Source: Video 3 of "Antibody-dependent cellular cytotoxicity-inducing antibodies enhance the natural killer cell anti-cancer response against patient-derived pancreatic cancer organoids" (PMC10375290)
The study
The authors co-culture patient-derived pancreatic cancer organoids with IL-2-activated natural killer (NK) cells from healthy blood donors, with or without antibodies that can trigger antibody-dependent cytotoxicity, and follow the cultures by live imaging.

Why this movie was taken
It belongs to a set comparing organoids alone with organoids given one of two NK cell doses. Here about 200 organoids (100 µm or smaller at harvest) were seeded with 50,000 NK cells, the higher dose (roughly 5 NK cells per tumour cell), with no antibody, on a basement-membrane gel. Organoids were pre-labelled with CellTracker Red (red); no label is described for the NK cells. A caspase-3/7 dye in the medium reports apoptosis (green). Both are overlaid on brightfield. Single panel, 10x, one frame every 30 min for 24 h; a clock is printed bottom right. Scale bar 400 µm; field 1.40 x 1.15 mm. Which patient's organoids and which NK donor are not stated; the dose is identified from file order.

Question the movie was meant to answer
What happens to the organoids and the NK cells over 24 h together, and where and when does apoptotic signal appear, if at all?

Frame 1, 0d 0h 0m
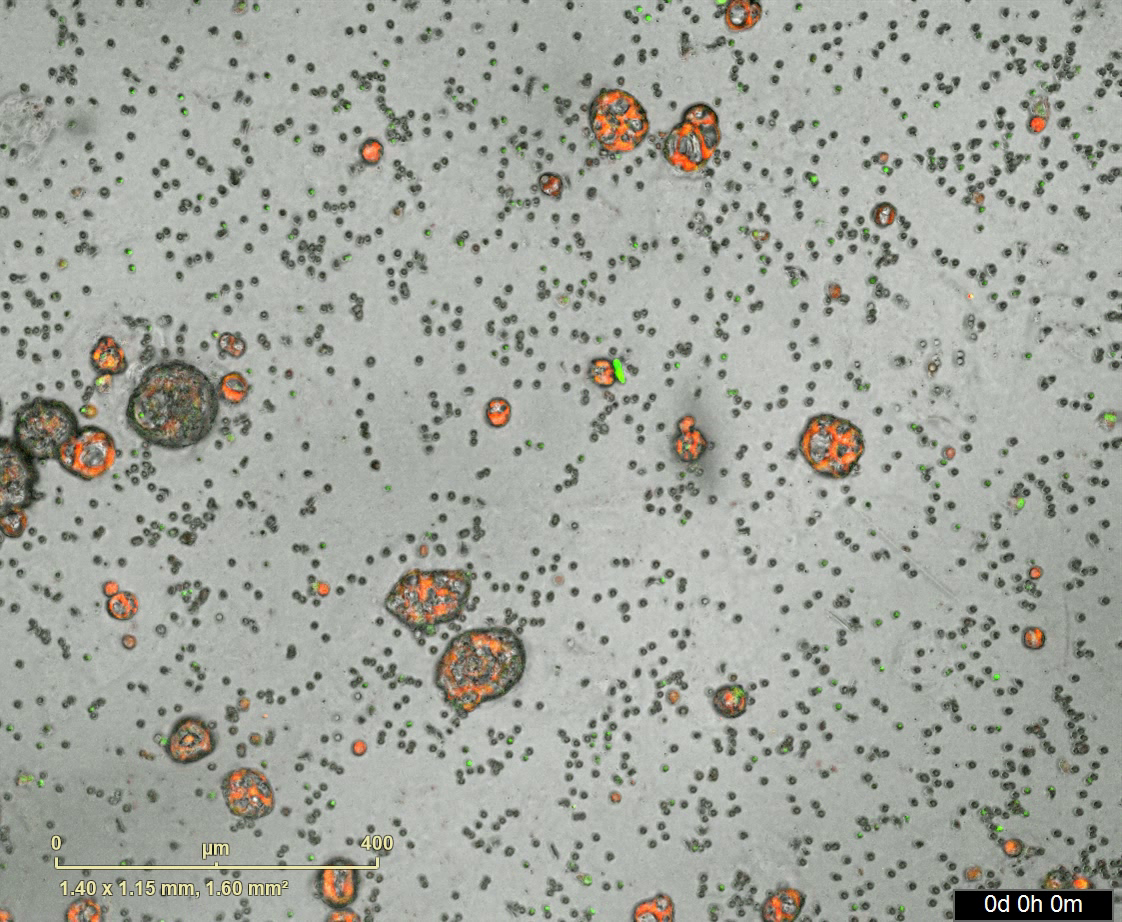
Two cell populations share a basement-membrane gel: epithelial organoids grown from a patient's pancreatic cancer, and IL-2-activated NK cells from a healthy donor. The organoids are polarised cell clusters, some apparently enclosing a lumen, from roughly 25 to just over 100 µm across, with single tumour cells or fragments among them. CellTracker marks their cytoplasm, patchily, and the largest, dense and granular organoids are dimmest, perhaps because the dye loaded poorly or some of their cells were already unhealthy.

NK cells normally crawl, touch a target and weigh activating against inhibitory ligands. If activation wins, they release perforin and granzymes or engage death receptors, and both routes can activate caspase-3/7 in the target. With no antibody added, this culture tests that natural recognition alone.

At the start the NK cells, presumably the unlabelled round cells about 10 µm wide, lie scattered singly or in loose groups, with no obvious concentration around organoids, so the attack has not visibly begun. Organoid outlines are intact. Caspase-3/7 signal is mostly in NK-sized cells or debris, probably a baseline of cells dying from handling, with only specks on some organoids. One bright elongated body beside a small organoid could be a dead fragment or debris.

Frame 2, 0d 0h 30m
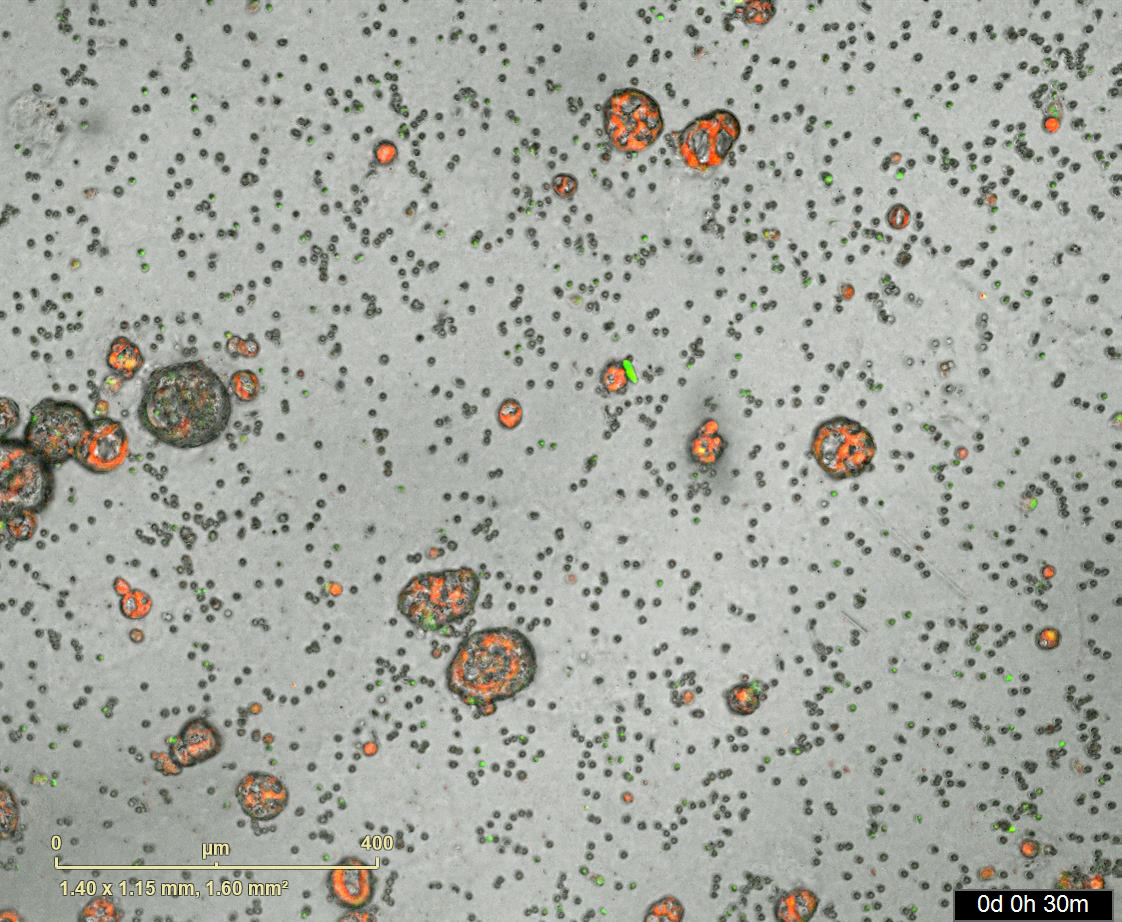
The NK cells are still in the search phase. Relative to the slightly shifted field, many change neighbours or small groupings within 30 minutes, while caspase-positive NK-sized bodies, such as a pair above the largest organoid, keep their spacing. That contrast suggests that living cells are crawling, although gentle fluid movement could also rearrange loosely attached cells. They have not gathered around organoids, and any contacts could still be chance encounters.

The organoids are remodelling or turning on the gel. A small one beside the largest becomes two-lobed, and an angular one near the centre looks rounder and more lobed. Rotation would expose a different profile, while epithelial contraction would alter the shape itself, and half-hour sampling cannot separate them.

The angular organoid also shows a caspase-3/7 patch at its lower edge. This could be an early tumour-cell death, an attached dying NK cell or a dead patch turned into view. Elsewhere caspase signal stays near baseline, so there is no clear NK-driven killing yet.

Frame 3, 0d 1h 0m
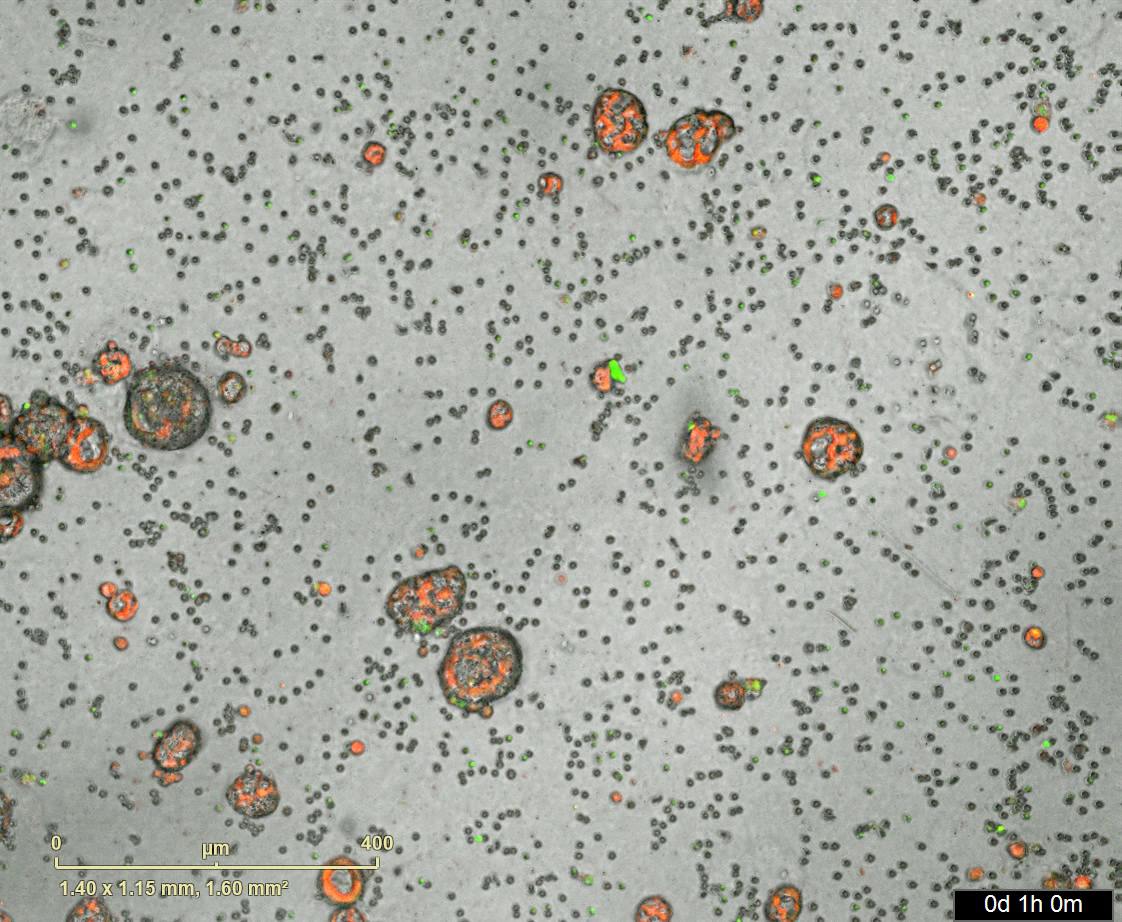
One organoid already softens while the first NK cells may be docking. In the cluster at the left edge, a dense round organoid loses its thick refractile rim between 30 minutes and 1h and becomes a fuzzier, granular mound with CellTracker-positive patches, a few NK-sized cells on top and one caspase-3/7-positive body at its edge. Flattening onto the gel, handling damage or early attack could each do this. A short row of small round cells also sits on the upper rim of the largest organoid, where fewer sat half an hour ago. Adhesion through integrins such as LFA-1 normally precedes the decision to kill, so contact alone does not show recognition, and most NK cells remain dispersed and keep rearranging locally.

The angular organoid's caspase-3/7 patch persists at its lower edge, which makes a brief passing contact less likely but still fits either a dying tumour cell or a stuck apoptotic NK cell. Its larger neighbour now has a smaller signal on its lower rim, and a small organoid at lower right, which carried caspase signal at 0h, now bears it on a bulge at its side. These deaths are local and peripheral, and most other outlines hold. Small organoids still change profile, so rotation could have exposed some of this signal; organoid-wide killing is not evident.

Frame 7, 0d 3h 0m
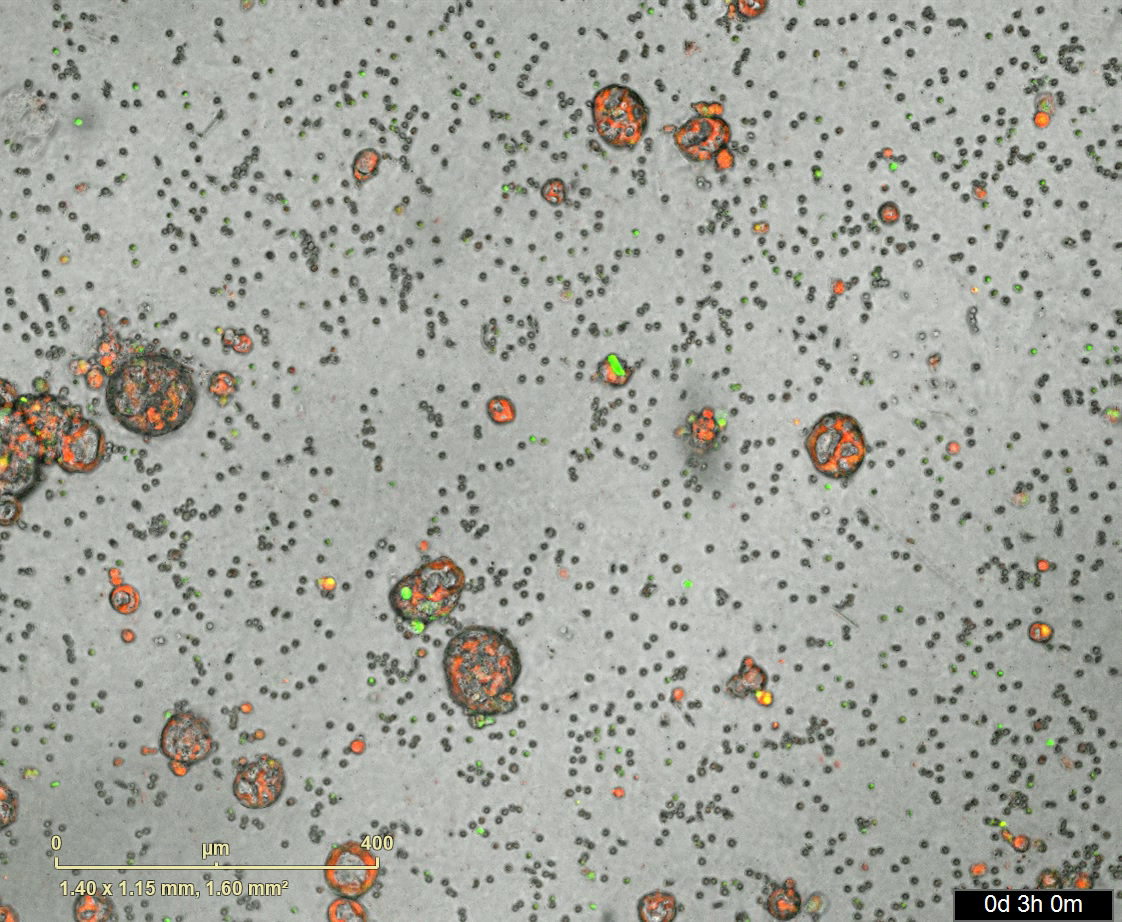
Small organoids are now losing cohesion, and some tumour cells are probably dying, while most larger organoids hold together. The small organoid beside the largest starts to separate by 1h 30m and is now a loose string of CellTracker-positive cells and fragments, with NK-sized cells among them; only a few fragments carry caspase-3/7 signal. Caspases cleave junctional and cytoskeletal proteins, so NK attack could produce this, but junction loss or handling damage could too. The left-edge organoid that softened by 1h is now a thinner granular patch.

The bulge on the small lower-right organoid carries both CellTracker and caspase-3/7 signal, which favours a dying tumour cell over a stuck NK cell, unless two cells overlap. The angular organoid gains a round, cell-sized caspase-positive body within its outline by 2h, which persists, while another clings to its edge. An organoid near the top bulges out CellTracker-bright lobes by 2h and shows only a caspase speck in the upper one at 3h, so there shape changes first.

A thin-walled organoid at the bottom edge does the opposite of failing: it opens from a narrow ring about 40 µm wide into a clearly wider cyst. That fits a sealed wall pumping fluid inward, though turning may contribute. Most NK cells remain dispersed, so any killing is still local.

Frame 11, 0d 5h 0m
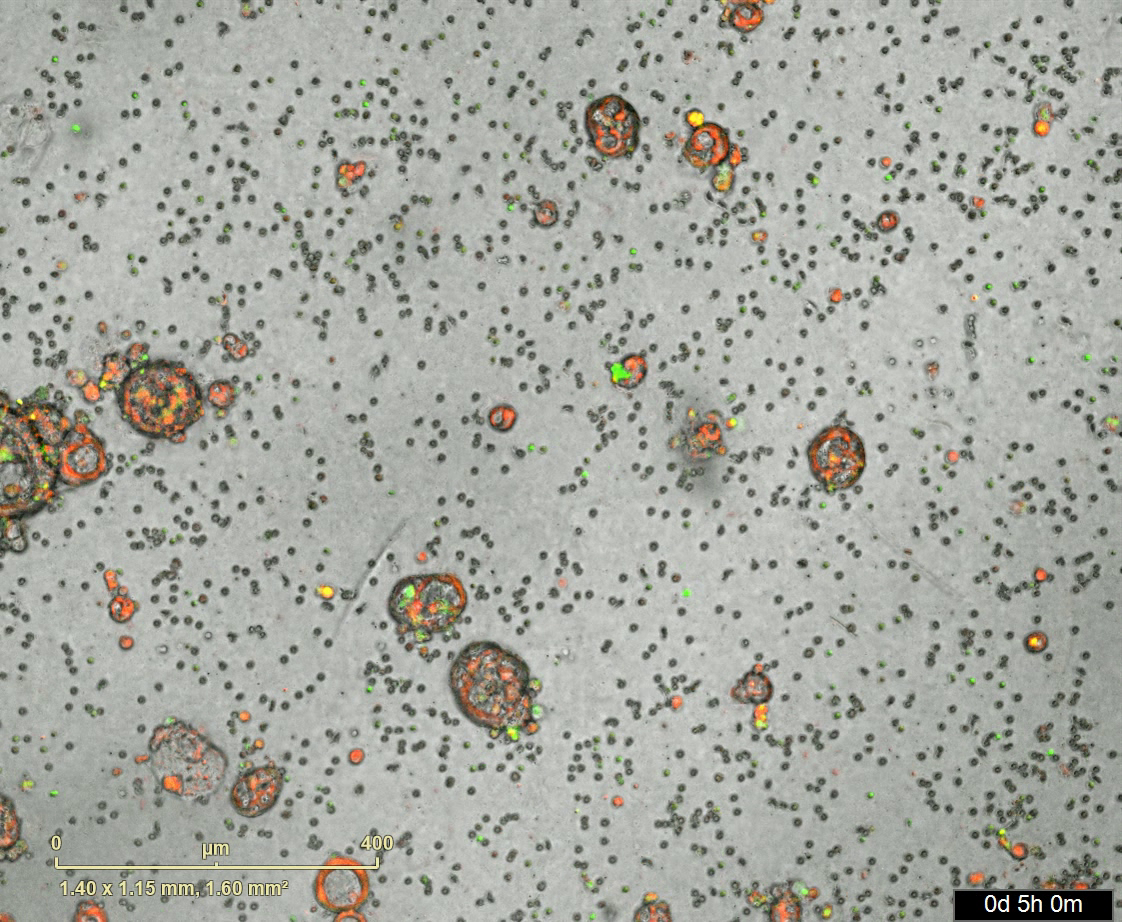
Tumour-cell death is spreading, but mostly as cells shed from organoid edges. The organoid near the top shows the sequence: an upper lobe that had bulged by 2h and held only a caspase-3/7 speck at 3h is strongly positive by 4h 30m while keeping CellTracker, and a lower lobe follows by 5h. The remaining body shows a smooth wall around a lumen, so the epithelium probably extrudes compromised cells and reseals, as epithelia generally do without losing their barrier (PMC8860846). Shape change thus preceded strong caspase activation here.

A different change begins around 3h 30m in an organoid at lower left: it pales, loses its refractile rim and widens from about 65 to 90 µm by 5h, with little caspase signal. Part of its advancing margin stays sharp and continuous, which fits cells flattening onto the gel better than rupture, although perforin-driven lysis or lumen collapse could look similar at first.

The largest organoid gains speckled caspase signal, on its surface or inside, yet stays whole. Most NK cells remain dispersed, so their responsibility for these deaths is unproven without the organoid-only control.

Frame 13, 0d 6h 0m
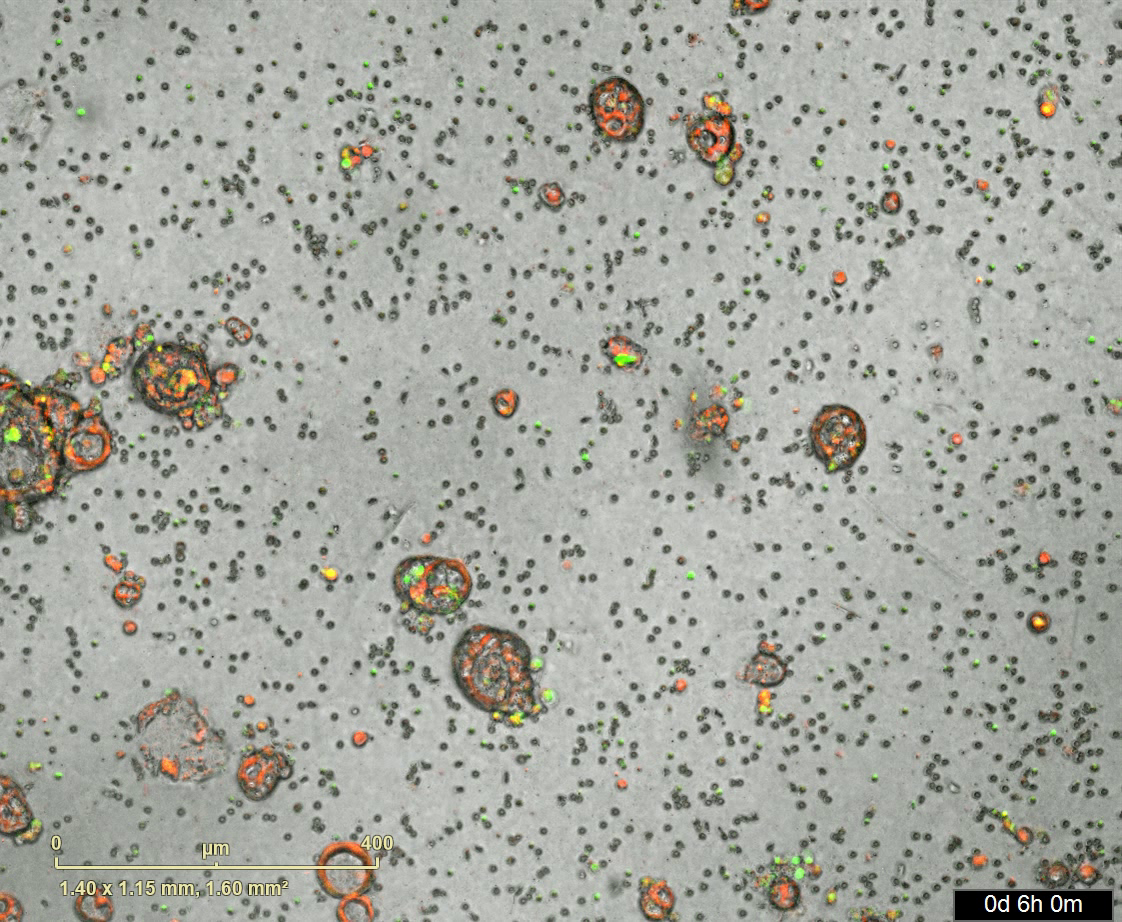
The largest whole organoid has moved from speckled caspase-3/7 activity to losing material at one spot. On its lower side, facing away from the string of loose fragments, a strong caspase-positive patch appears at 5h 30m. By 6h that patch has dimmed and given way to a tuft of small blebs and granular bodies. The order fits a cell or two completing apoptosis and fragmenting within an hour, probably while being extruded. The rest of the outline holds, although a caspase-positive core also carrying CellTracker persists.

The small organoid right of centre, beside the bright elongated body present since 0h, loses its compact outline and becomes lobed by 6h. The bright body shows no clear growth, so this is loosening beside an old caspase-positive fragment and not clearly new apoptosis. A small organoid at upper left, stretched since 2h, breaks up and gains caspase signal from 5h. Caspase-positive bodies and NK-sized cells gather on one near the bottom edge; those bodies show little CellTracker, so they could be dying NK cells.

At the left edge, the clustered epithelium now encloses a lumen beside a large caspase-positive mass, so some dying cells appear to be kept inside. The pale organoid keeps spreading, to about 110 µm, with part of its margin sharp and still little caspase signal, which favours attached cells flattening over rupture. NK cells remain mostly dispersed, so cause is unresolved.

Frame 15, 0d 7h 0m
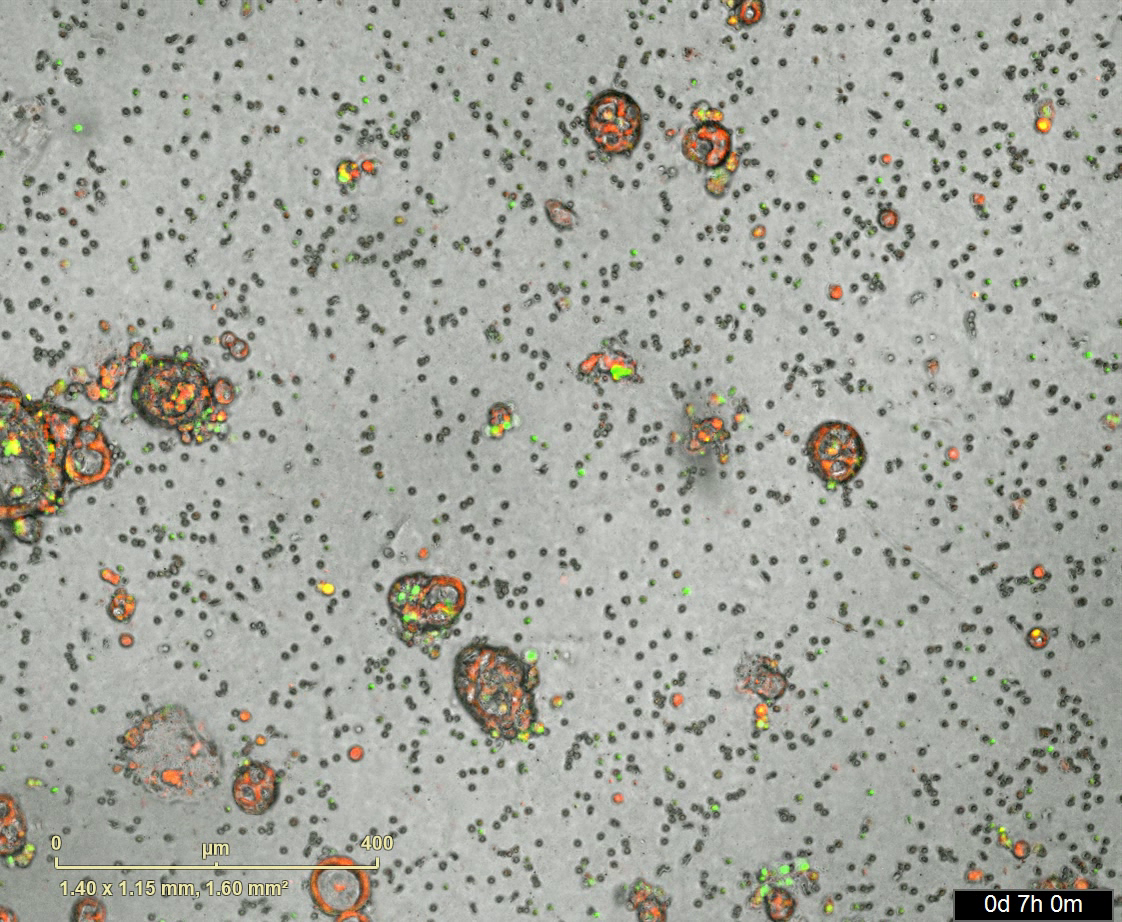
A small organoid midway between the largest whole organoid and the one beside the bright elongated body now breaks down quickly. It is compact and CellTracker-positive at 6h, has caspase-3/7 activity on its lower side and a broken outline by 6h 30m, and is a cluster of mixed fragments by 7h. Small organoids have few cells to absorb a loss, so a few deaths can destroy them. The organoid beside the bright body comes apart further, into a short row of CellTracker-positive lobes.

Other small organoids change shape without such breakdown. The lower-right one, which had pinched off a dying bulge, turns granular on one side by 7h but keeps a curved wall on the other. A small organoid at upper centre, already stretched at 5h 30m, becomes a pale spindle with an unbroken outline. Shedding, turning or stretching along the gel would fit these better than membrane rupture.

In the largest whole organoid, caspase-positive bodies now stud the shed tuft while core signal weakens, perhaps as dead cells degrade or shift focus. Several larger organoids remain intact. With NK cells still dispersed, their role remains unproven.

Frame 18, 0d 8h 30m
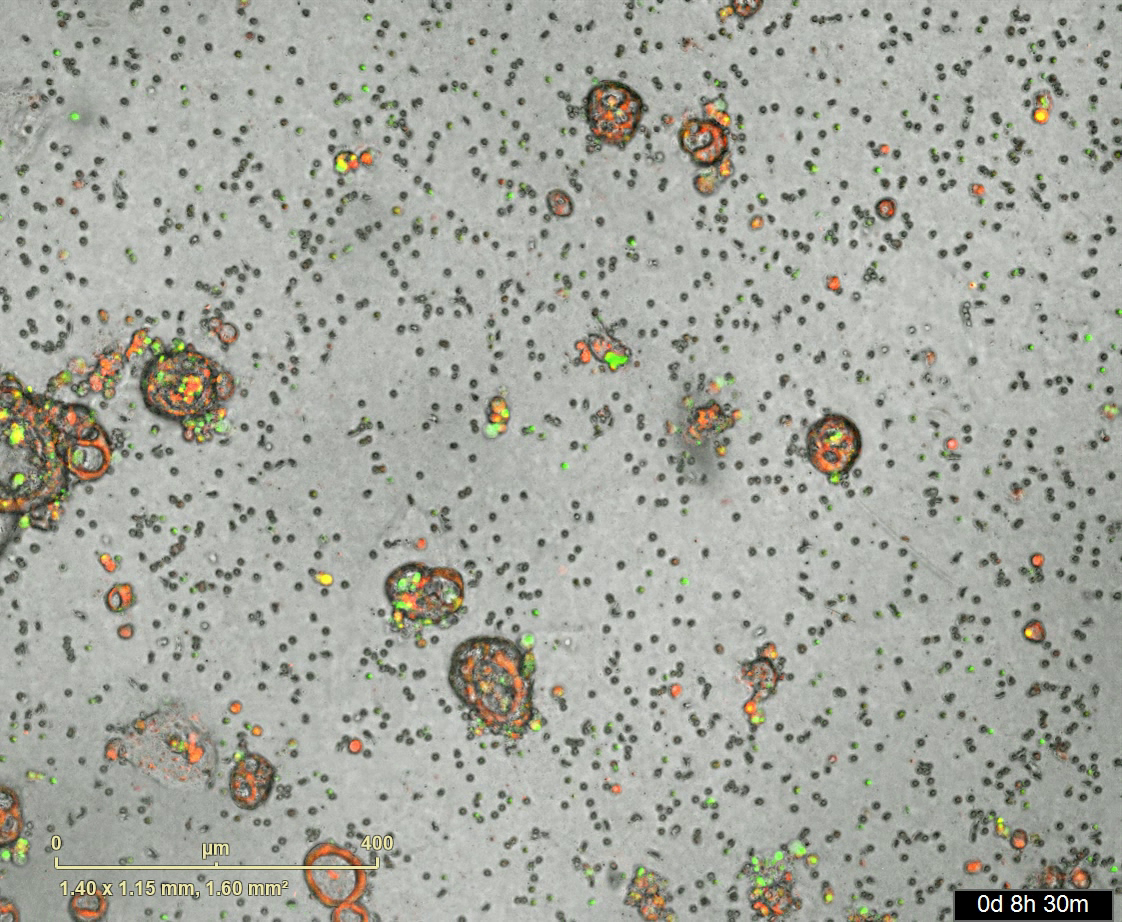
Tumour-cell loss now reaches organoids at the bottom edge, while others retain or shed dying cells and keep a compact outline. The bottom-edge organoid that had gathered caspase-3/7-positive bodies loses its boundary, in the part within view, by 8h 30m and becomes a loose patch of caspase- and CellTracker-positive fragments, and its neighbour to the left turns granular with new caspase signal. The dying bodies gathered before the organoid broke up, which fits attack from the rim, but extruded tumour cells would look similar.

The right-hand organoid develops a clear caspase-positive spot inside its wall by 7h 30m while its rim stays unbroken, so this death appears internal. The largest whole organoid regains caspase signal in its core, so the earlier fading was probably a focus or rotation effect, not clearance. The dense granular organoid below the two-lobed one now shows a clearer CellTracker-positive wall with debris outside, consistent with extrusion and resealing, or a turn.

The pale spindle becomes a compact oval again, so its stretching was reversible. In the pale sheet at lower left, a CellTracker-bright clump shifts from one side to the other by 8h and gains a little caspase signal by 8h 30m; the sheet is probably still moving, or dead cells are sliding over it. NK cells remain largely dispersed.

